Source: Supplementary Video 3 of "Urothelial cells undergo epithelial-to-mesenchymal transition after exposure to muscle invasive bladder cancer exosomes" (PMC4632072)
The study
The authors isolate exosomes (small secreted vesicles) from two human muscle-invasive bladder cancer cell lines, T24 and UMUC3, add them to primary human urothelial cells, and compare marker expression, motility, migration and invasion with PBS-treated controls.

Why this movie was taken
It is one of three live-imaging videos of primary urothelial cells plated on collagen IV-coated chambered cover glass with PBS, T24 exosomes or UMUC3 exosomes. The caption does not name the treatment; from the order in the text this is probably the UMUC3 exosome condition, but that is unsure. Cells were allowed to attach for 60 min before filming. Single grey transmitted-light panel (the paper says phase time-lapse, x20 objective), with no fluorescent marker. Frames were taken every 2 min for about 6 h; the printed clock runs from 0 to about 5 h 58 min. No scale bar is visible.

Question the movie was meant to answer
How do individual urothelial cells move and change shape on collagen IV under this treatment?

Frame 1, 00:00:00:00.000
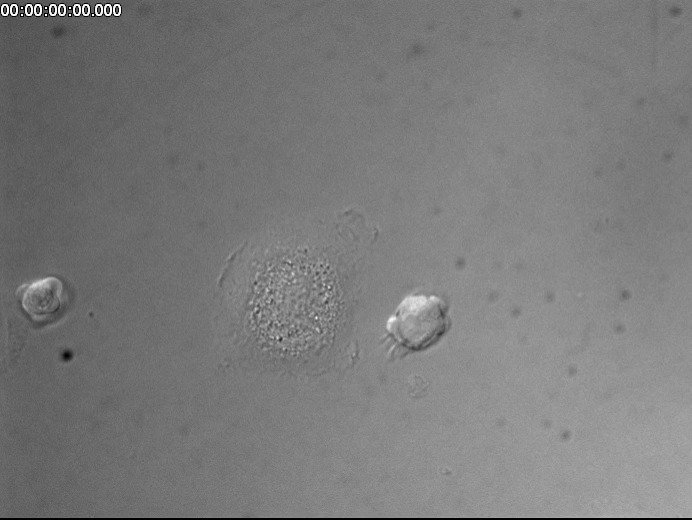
These are primary human urothelial cells, the epithelium that lines the bladder, settling singly on collagen IV, a major basement-membrane component. Such cells normally bind it through integrins such as α1β1 and α2β1. Adhesion signalling through Rac and Arp2/3 then drives actin into flat lamellipodia, while myosin II contraction pulls the body along and frees the rear. In the tissue, cell–cell junctions restrain this machinery; isolated cells lack that restraint. The experiment asks whether cancer-cell exosomes, probably from UMUC3 here, change how these cells move and change shape. Exosomes are too small to resolve, so any effect must be judged from cell behaviour and against the PBS movie.

An hour or so after plating, the cells are at different stages of attachment. The central cell has already spread: a broad, very thin lamella surrounds a granule- and vesicle-rich centre, and curved ridges at its margin suggest membrane ruffling, with no single dominant front. Its neighbour is still rounded and thick, but anchors itself on one side with several fine processes, either exploratory filopodia or retraction fibres; one frame cannot separate these. A smaller cell farther away is also rounded and barely spread. Whether the rounded cells are slow to spread, contracted or unhealthy remains open.

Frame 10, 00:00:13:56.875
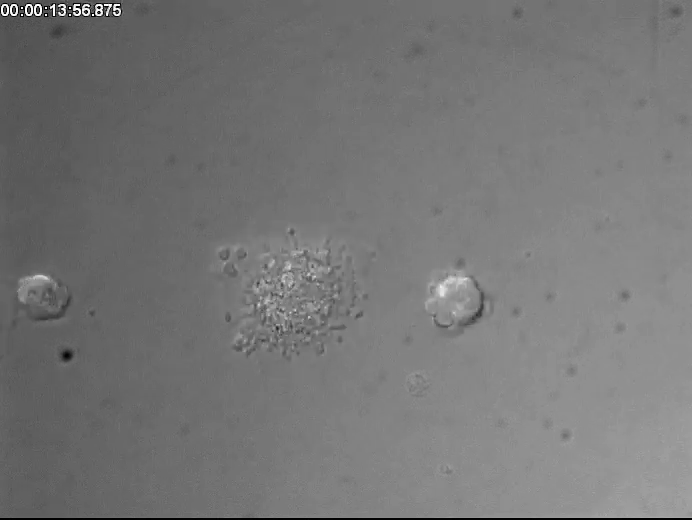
The central cell gives up its spread state in under a quarter of an hour. Its ruffles subside over the first 6 min, the lamella draws in by 8 min, and by 12 to 14 min a rough, granular body is left, ringed by blebs, short beaded processes and rounded fragments that look separate from it. Rapid actomyosin contraction against remaining adhesions would leave retraction fibres, and membrane lifting off a weakened cortex would bleb. This resembles the execution phase of apoptosis, in which caspase-cleaved ROCK1 drives contraction, but without a death marker, acute stress or a reversible collapse remains possible. The smooth rounding of mitosis fits poorly.

The rounded neighbour is motile: it shifts by somewhat less than its own diameter away from the central cell, pushing out changing lobes. Its processes trail behind and are lost by 12 min, so they were probably retraction fibres. The far cell also loses its thin basal extension, so a shared stress is possible; exosomes cannot be credited from this movie alone.

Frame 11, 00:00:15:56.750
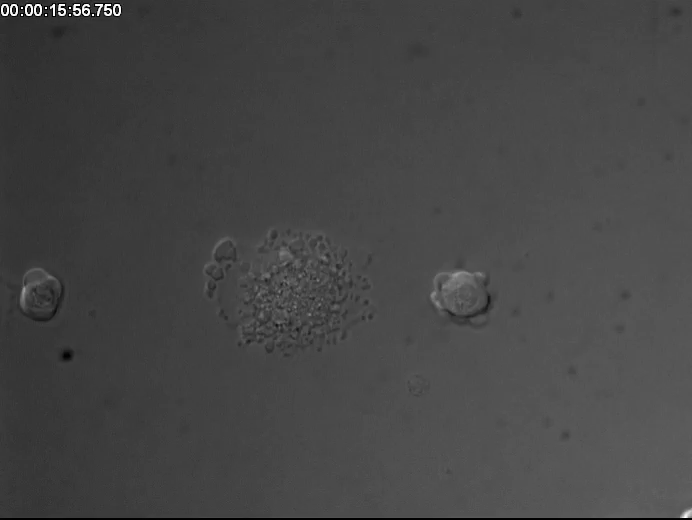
The two rounded cells are blebbing, while the central cell stays contracted but shows a thin sheet on one side. Around the neighbour, smooth, clear lobes now bulge from several sides in a different arrangement from 2 min earlier, and its body moves only slightly. The far cell also carries one broad, smooth bleb. Probably actomyosin pressure pushes membrane off a locally weakened cortex, then actin reassembles beneath it and myosin pulls it back. In other cells retraction alone takes about a minute or two (PMC4632591), so this sampling cannot follow single blebs or show that they retract. Blebs facing all ways fit unpolarised contractility, as in early spreading, better than directed migration, though stress or early death is not excluded.

The central cell remains a broad granular patch with beads at its margin. On one side the outlying lobes look larger, and they now line up along a thin arc that curves back to the body. They are therefore probably blebs and beads on the rim of a very thin sheet still joined to the cell, not loose fragments, although focus and brightness also changed. This keeps a reversible collapse as plausible as death.

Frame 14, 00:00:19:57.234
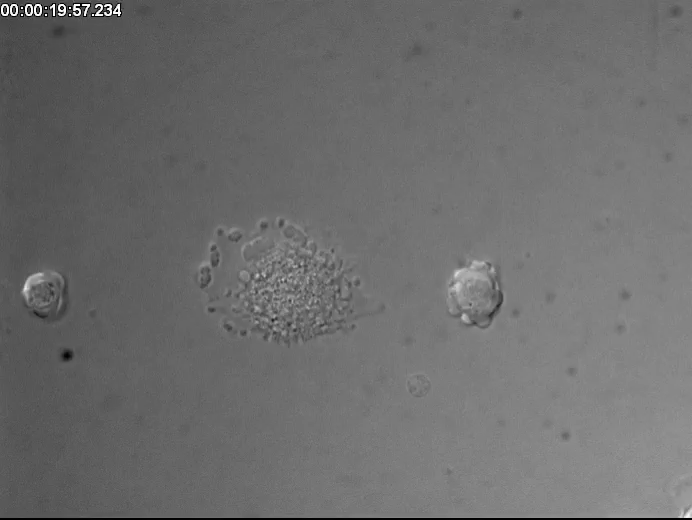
The neighbour keeps cycling its cortex and creeps on, moving roughly a quarter of its diameter farther from the central cell. Its blebs are rearranged at each 2-min step and now crowd around most of its edge, with no stable front, so this displacement could be weakly biased blebbing or rolling on poor adhesions. The far cell's broad bleb has flattened within 2 min, leaving a rounder body with a low crescent along one side. That is good evidence for retraction, probably by myosin after actin reassembles, and favours live blebbing over passive swelling.

The central cell draws its granules into a denser core, while smooth lobes bulge beside it and the beaded arc now runs farther around it, clear of the body. A fine process also points toward the neighbour. The largest outlying lobe has shrunk or split, as a bleb would and as a steadily swelling fragment would not. The persistent, lengthening arc supports a very thin sheet still joined to the cell, so partial recovery is becoming more likely than apoptosis, though neither is settled.

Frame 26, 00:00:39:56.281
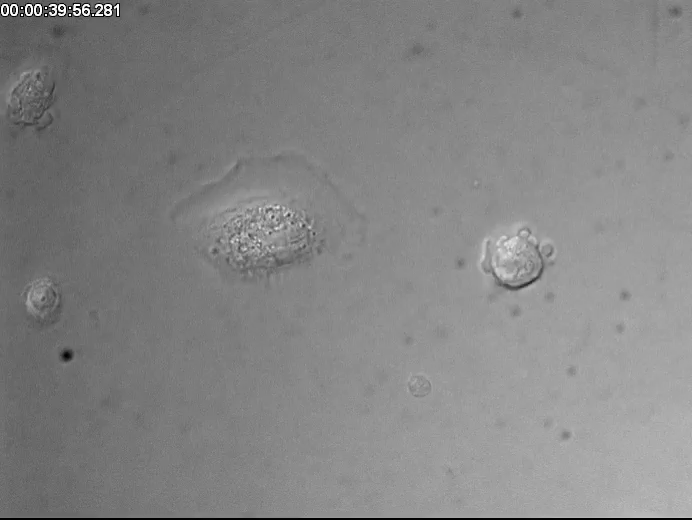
The central cell recovers and polarises: it rebuilds a broad lamella on one side and moves toward it. From 24 to 34 min the beaded arc stays joined to the cell as the rim of a thin sheet. By 38 min the sheet has a smooth, fan-shaped front with beads only at its ends, and by 40 min these are gone. The granular body has followed by about half its width, leaving short, probably retraction, fibres behind. Rac–Arp2/3 actin assembly probably drives the front while myosin II pulls the body up. This rules against the apoptosis reading; the collapse was reversible, and most "fragments" were probably blebs or beads on a thin margin.

The neighbour travels about three-quarters of a diameter farther from the central cell, still blebbing without a lamella, so it gains net movement from a bleb-based or weakly adherent mode. The far cell stops blebbing, stays in place and gains a faint skirt, perhaps early spreading. A lobed newcomer enters beyond it and becomes less blebby by 40 min.

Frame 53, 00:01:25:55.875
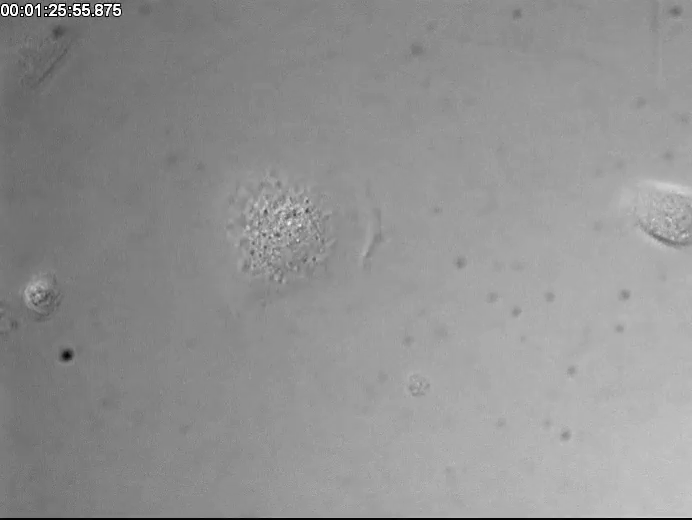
The neighbour switches from blebbing to lamella-led migration. It still blebs at 48 min, but by 52 min its body is smooth; by 62 min it has flattened and elongated, with a thin sheet and ruffle on the side facing away from the central cell. It then moves roughly twice as fast, reaching the edge of the field by 86 min. Firmer integrin adhesion probably let Rac–Arp2/3 protrusion replace contractile blebbing: Walker carcinosarcoma cells switch from blebs to lamellipodia when they meet a more adhesive surface (PMC3989058). The blebbing thus looks like a phase of late attachment, not dying.

The central cell loses its front: the broad lamella fades by 56 min, and new arcs form on one side, then the opposite side, then back. Its body ends only slightly displaced, so the polarity I reported at 40 min did not persist. Competing protrusions without one stable Rac domain would explain this.

The newcomer flattens into a thin, faint cell, though focus may contribute. From about 1:18 it turns back toward the corner it came from, drawing up a straight, thick margin at its rear by 1:22. The far cell stays round and in place, and small granules, perhaps of another thin cell, appear beside it at the field edge from about 1:12. Such variation under one treatment prevents attributing the switch to exosomes.

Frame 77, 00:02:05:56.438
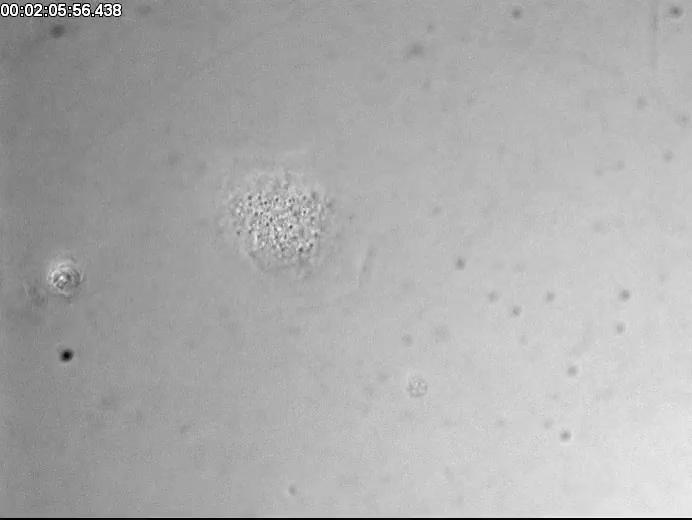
The central cell keeps polarising and losing its polarity, so it works hard without travelling. By 92 min its granular body has lurched toward the arc I noted at 86 min, a thick ridge marking that edge. It shifts back toward the opposite side by 106 min and reverses again by 118 min, each time by roughly a quarter to a third of its diameter. At 126 min it is broad again, near its starting point, with faint margins on two sides. Alternation between compact and spread bodies suggests that myosin II contraction repeatedly overcomes short-lived Rac-driven protrusion and adhesion, although focus contributes to some of the contrast.

The far cell, nearly stationary until now, moves about two-thirds of a diameter toward the central cell while staying round with a narrow skirt. The granular patch beside it shifts too; if this belongs to a thin cell, the rounded one may be carried rather than crawling. The patch is not the newcomer, which is still visible, mostly withdrawn into its corner, while the patch is already present.

The neighbour migrates out of view by about 100 min, so whether its polarity persists can no longer be followed.

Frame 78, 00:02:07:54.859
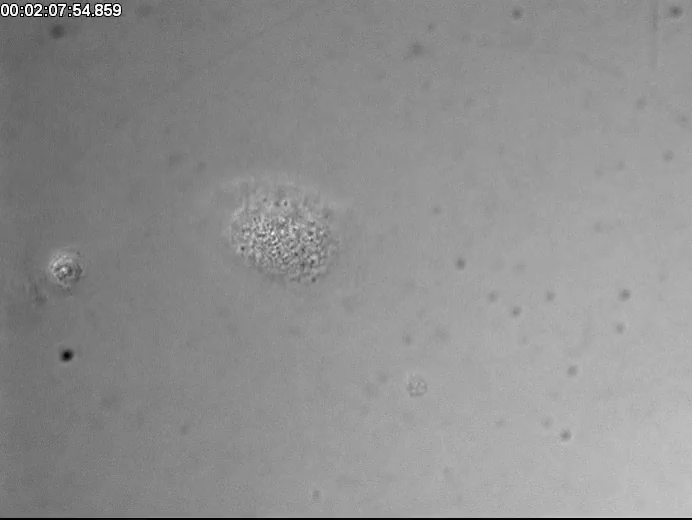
The central cell makes another short lurch. In 2 min its granular body shifts by about a fifth of its width, roughly toward the side where the faint ridge stood, and changes from round to a slanted oval. On the opposite side the thin margin draws in to a closer, better-defined arc, with a sparsely granulated zone between it and the body. The ridge itself is no longer visible, so that protrusion has probably retracted or flattened beyond detection, although the whole image also dimmed. Myosin II contraction pulling the margin and body inward against uneven adhesions would explain this better than steady advance behind a lamellipodium, since no clear front replaces the ridge. It fits the unstable polarity described earlier.

The far cell stays round and shifts by about a quarter of its diameter, while the granular patch beside it barely moves. This slightly weakens my suggestion that a thin cell carries it, but one step cannot settle that.

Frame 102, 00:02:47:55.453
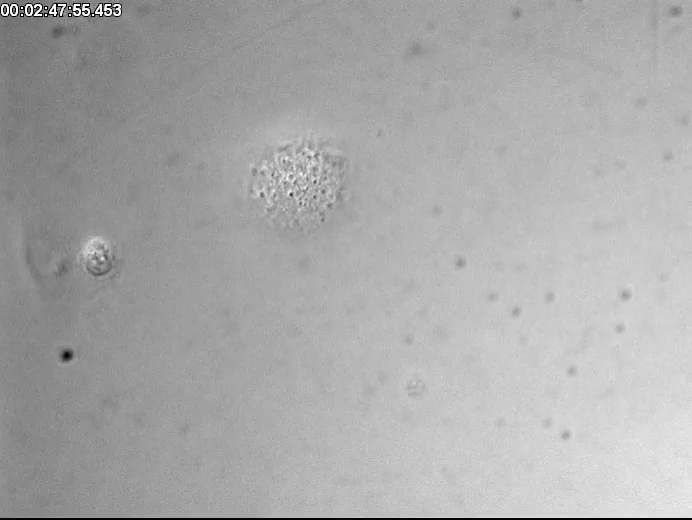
The central cell now makes net progress: over 40 min its granular body creeps about half its width in one direction, past the limit of its earlier back-and-forth lurches. Its outline still alternates between elongated and round, so contraction remains cyclic, but each shift now adds to the last. Probably Rac-driven protrusion has become biased to one side: curved ridges, most likely ruffles on an otherwise invisible thin lamella, recur ahead of the body at about 2:12, 2:24 and 2:30 to 2:34. Each lasts only a few minutes, so the bias is renewed in bursts rather than held as one lasting front.

The far cell moves about one diameter nearer the central cell, unevenly, staying round with a narrow skirt. The granular patch follows over a similar distance, and a long curved margin becomes visible behind it from about 2:18. This revives the idea that I weakened last time: a thin cell may be carrying or pushing the rounded one. Independent crawling remains possible.

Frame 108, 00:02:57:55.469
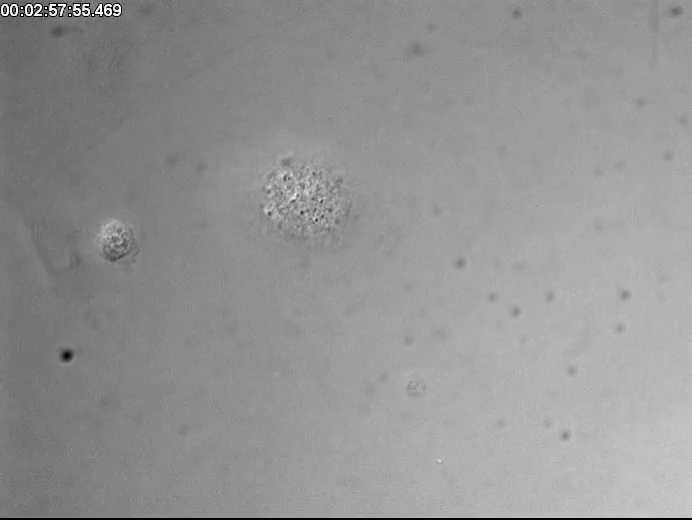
The central cell turns round. Its granular body, which had been progressing steadily one way, compacts slightly and creeps about a fifth of its width back, giving up roughly a third of that gain. A small ridge appears on the new leading side at 2:52 and an arc there at 2:54, while nothing comparable forms at the old front. They are probably ruffles, so Rac–Arp2/3 protrusion may have moved to the opposite side of the cell. A shift this small could still be contraction of the body within a thin lamella rather than migration.

The far cell advances in one quick step and then rests, which is stick-slip movement rather than steady crawling. It shifts by a little over half its diameter toward the central cell, mostly between 2:50 and 2:52, and barely moves over the last 6 min. The granular patch behind it lags, then catches up by 2:54 over about half that distance, and the long curved margin also draws forward. This ordering makes a passive ride less likely: the rounded cell seems to lead, perhaps with myosin II tension pulling up an attached rear. Patch and margin could therefore be its own trailing sheet, rather than the separate thin cell I suggested earlier, although two attached cells would look much the same.

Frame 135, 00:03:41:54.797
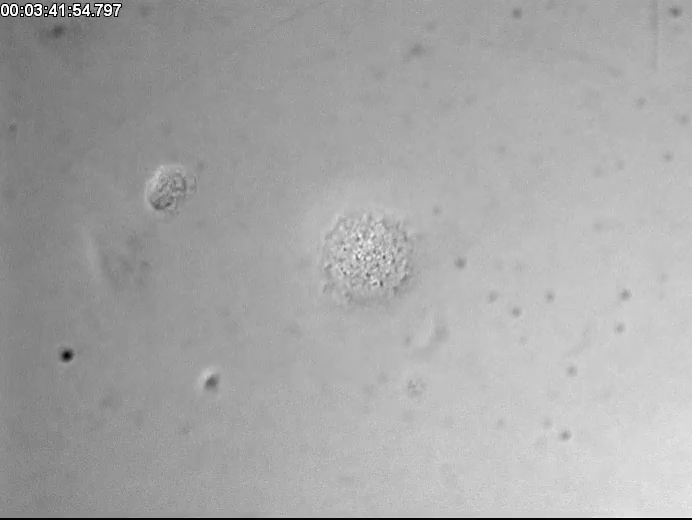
The central cell has become a persistent migrator. Its granular body travels about one full diameter in 44 min along a nearly straight path, fastest in the first 8 min, without the earlier reversals. A curved ridge on the leading side at 3:12, and another farther ahead at 3:42, are probably ruffles on a mostly invisible lamella. Rac–Arp2/3 protrusion is probably now held to one side while myosin II pulls the body up, so my earlier reading of contraction alone is less likely.

The far cell keeps its stick-slip movement, covering nearly two diameters with clear steps at 3:12–3:18 and 3:36–3:42, and ends oval. It no longer approaches the central cell, so attraction is not supported. Its path diverges from the granular patch and the gap nearly doubles, which favours a separate thin cell over the trailing sheet I suggested.

A small object entering late moves several times faster than either cell, so it is probably drifting rather than crawling.

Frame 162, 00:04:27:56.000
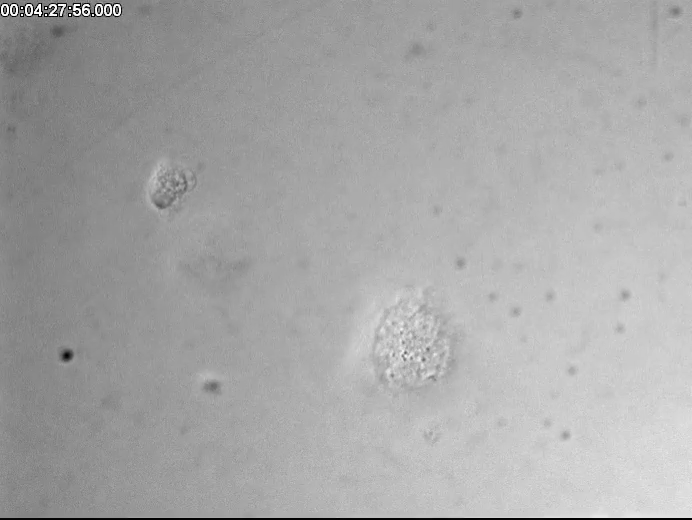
The central cell keeps its polarity and steers. Its granular body travels about one diameter at a fairly steady pace, without reversals, along a path that bends gently. Ruffle-like ridges appear first on one flank ahead, then straight ahead, then toward the other flank, so competing Rac–Arp2/3 protrusions within a broad leading edge probably set the turn. A small granular clump in its path lies still until about 4:12, then shifts ahead of the body, probably pushed or carried by a lamella too thin to see. By 4:28 the body is elongated along its route.

The far cell stays in place throughout, with a small clear bleb. The granular patch glides past it by nearly two of its diameters, independently, which strongly supports a separate thin migrating cell; its body moves about as fast as the central cell's. Another granular body, probably a similar spread cell, enters beyond them. The drifting object has stopped, so it has probably settled.

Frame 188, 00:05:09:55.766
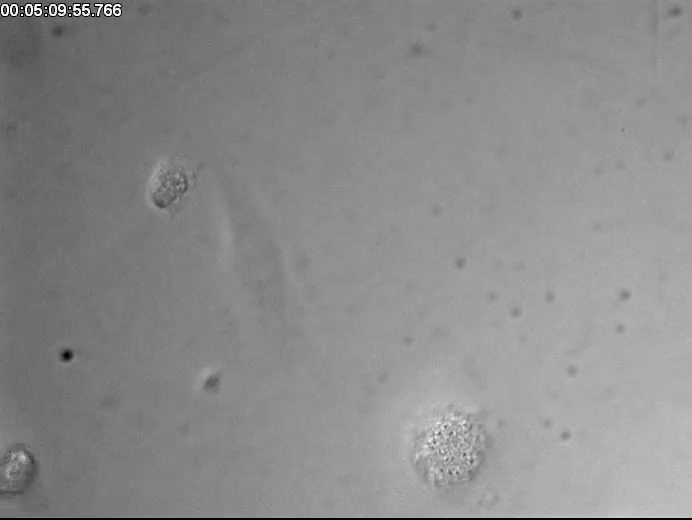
The central cell stays polarised and travels faster: its granular body covers roughly one and a third diameters, still without reversing, slowest at about 4:42–4:48 and fastest in the last 6 min. A ridge along its trailing flank fades as the body compacts and speeds up, so rear adhesions probably gave way to myosin II tension. The clump keeps moving ahead, but the gap narrows by about a third, supporting an unseen lamella that pushes or carries it while the body catches up.

The thin cell stops gliding and reshapes into a spindle with raised, nearly parallel sides between 4:42 and 4:48, then holds position and lengthens. Adhesion at both ends with contracting flanks would explain this. Elongation can look mesenchymal, but shape alone cannot show a change of cell state; its later fading may be flattening or dimming.

The far cell remains stationary, still with a small bleb. Another rounded cell enters the field, lobed at 5:04 but smoother by 5:10.

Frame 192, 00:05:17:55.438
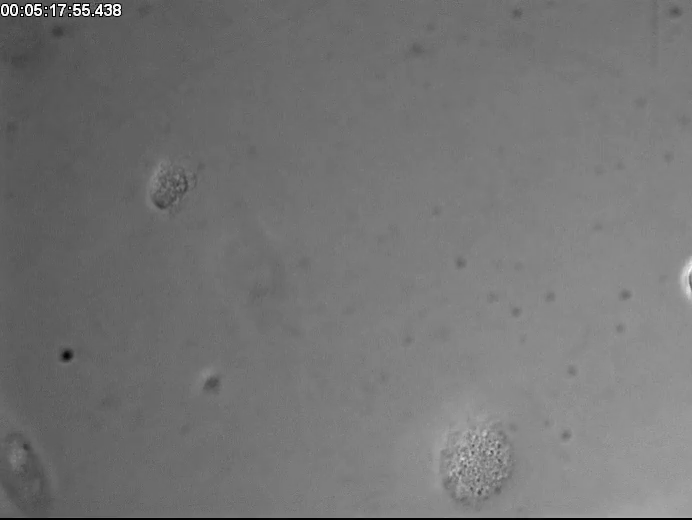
The rounded cell that entered last spreads rapidly, changing from a thick, compact body to a broad, thin oval within 8 min. It begins to flatten by 5:12, and by 5:16 it is roughly twice as long, with a granular centre that is probably the nuclear region. Rac–Arp2/3 protrusion and new integrin adhesions probably outcompeted cortical contraction; re-spreading after a brief contraction is also possible.

The central cell stays polarised and steps forward, its granular body covering about a third of its diameter without reversing. A faint ridge appears ahead at 5:12 and another on one flank at 5:14, then both vanish, as expected of short-lived ruffles on a mostly invisible lamella. The clump keeps moving ahead until 5:16, then can no longer be followed near the field edge.

The thin cell holds position but loses its raised sides by 5:14, while the equally dimmed far cell stays distinct, so flattening is likely and the spindle shape was transient. A thick, rounded cell begins to enter the field from beyond the central cell.

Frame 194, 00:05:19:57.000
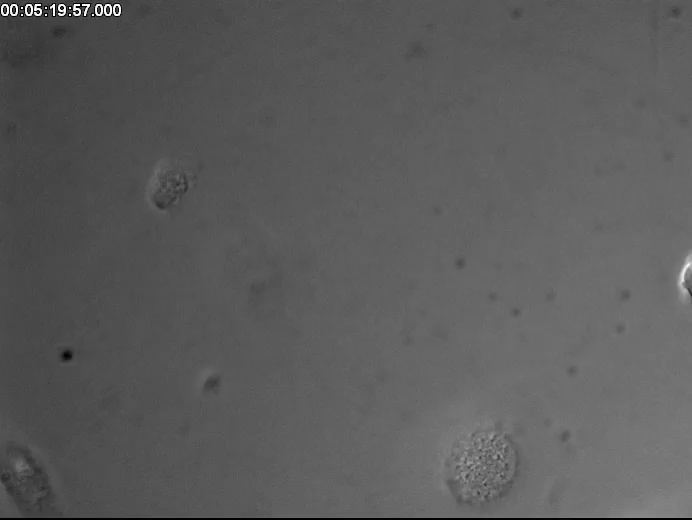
The central cell continues its polarised migration, but with only a small step: its granular body advances about a tenth of its diameter and becomes rounder, with a crisper edge at the rear. A faint curved ridge now stands well ahead of the body, about half a diameter beyond its edge. This is probably a new ruffle where Rac–Arp2/3 actin lifts the rim of an otherwise invisible lamella, while myosin II tightens the body behind it.

The recently spread oval cell shifts its visible outline slightly along its long axis, drawing in one end as the other extends. Its granules look coarser and its margin more defined, so it may be polarising or partly contracting, although the dimmer image alters contrast.

The thick cell still entering beyond the central cell moves slightly farther in, and its edge changes from smooth to notched. That suggests a lobed, active cortex, but too little is visible to separate blebbing from drift. The far and thin cells hold position.

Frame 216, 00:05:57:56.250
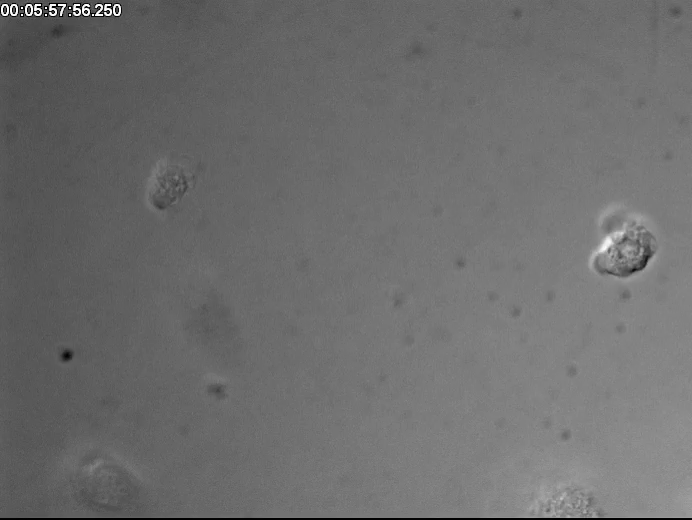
Three cells show different states of the same adhesion–contraction balance. The recently spread oval cell contracts again within a few minutes, compact with a beaded margin by 5:24 and lobed until about 5:36, then rounds smoothly, flattens by 5:46 and moves inward by about one diameter. Its spread state was therefore reversible, as in the central cell early on; myosin II tension probably briefly overcame Rac–Arp2/3 protrusion and adhesion.

The thick entering cell advances while its lobes rearrange, most prominently on its advancing side. By 5:58 it is elongated and angular, with a broad clear lobe. Biased blebbing probably contributes to this movement, and the shape change may begin attachment, although drift is not excluded.

The central cell travels more than one diameter without reversing and is leaving view, so its polarity persists. The thin cell glides again, and the settled object shifts slightly as it nears, perhaps touched by an unseen margin. The far cell stays put. Such variety within one condition means any exosome effect needs comparison with PBS-treated cells.

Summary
Single urothelial cells move on collagen IV by balancing adhesion and protrusion, probably driven by Rac–Arp2/3 actin, against myosin II contraction. None of these molecules is labelled here. The central cell began broadly spread, collapsed into a granular, blebbed body by 0:14, and rebuilt a fan-shaped lamella by 0:40. It then lost that front and lurched back and forth until about 2:08. Net progress in one direction followed, until it turned back at about 2:50; from about 3:00 it migrated persistently, bending gently, until it was leaving the field at 5:58. Its neighbour blebbed until about 0:50, flattened and put out a ruffled sheet by 1:02, then moved about twice as fast and left by about 1:40. The far cell stayed mostly rounded, moved in stick-slip steps between about 1:26 and 3:46, and was stationary from then on. A separate thin cell glided, paused as a spindle around 4:48, and later moved again. A late-entering cell spread within 8 min (by 5:18), contracted by 5:24 and flattened again by 5:46.

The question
The movie answers this partly. It shows clearly that the cells move individually and change shape reversibly, using at least two styles: blebbing while rounded, and lamella-led migration when spread. The frames at 0:00 and 0:40 show blebbing beside lamella building; those from 3:00 to 5:58 show the central cell's long directed path. A rounded cell stays put from 4:28 to 5:58, so behaviour is not uniform. The movie does not show what the treatment does: its identity is uncertain, few cells are visible, some leave view, thin margins are often invisible, and no scale bar allows absolute speeds. In both companion videos, which should cover the other two conditions, cells in a beaded, contracted state also re-spread, and in one of them rounded cells stay put for hours. These behaviours are therefore not unique to this condition, and only counts over many PBS-treated cells could show a difference in degree.

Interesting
First, the central cell's collapse looked apoptotic but reversed within about 26 min. The recovery is clear; its cause is not. A spread cell in one companion video also collapses in its first quarter-hour and later re-spreads, which favours a shared cause such as handling stress or a normal contractile pulse over this treatment. Live caspase and RhoA reporters, with and without a ROCK inhibitor, would help separate these.

Second, the neighbour switched from blebbing to lamella-led movement and sped up. The switch is clear in this one cell. Firmer integrin adhesion may trigger it, which is a guess here, although another carcinoma line switches this way with surface adhesiveness (PMC3989058). Blocking β1 integrin or varying collagen IV density, while imaging actin and paxillin, would test this.

Third, the central cell gained lasting polarity only after nearly three hours, with a last reversal at about 2:50. I am confident of the change in path, but not of its cause: delayed polarity maturation, matrix deposition and a slow exosome response are all possible. Tracking many cells with a Rac reporter, under PBS and each exosome source and with treatment time varied, would test whether onset depends on exosomes or on time since plating.

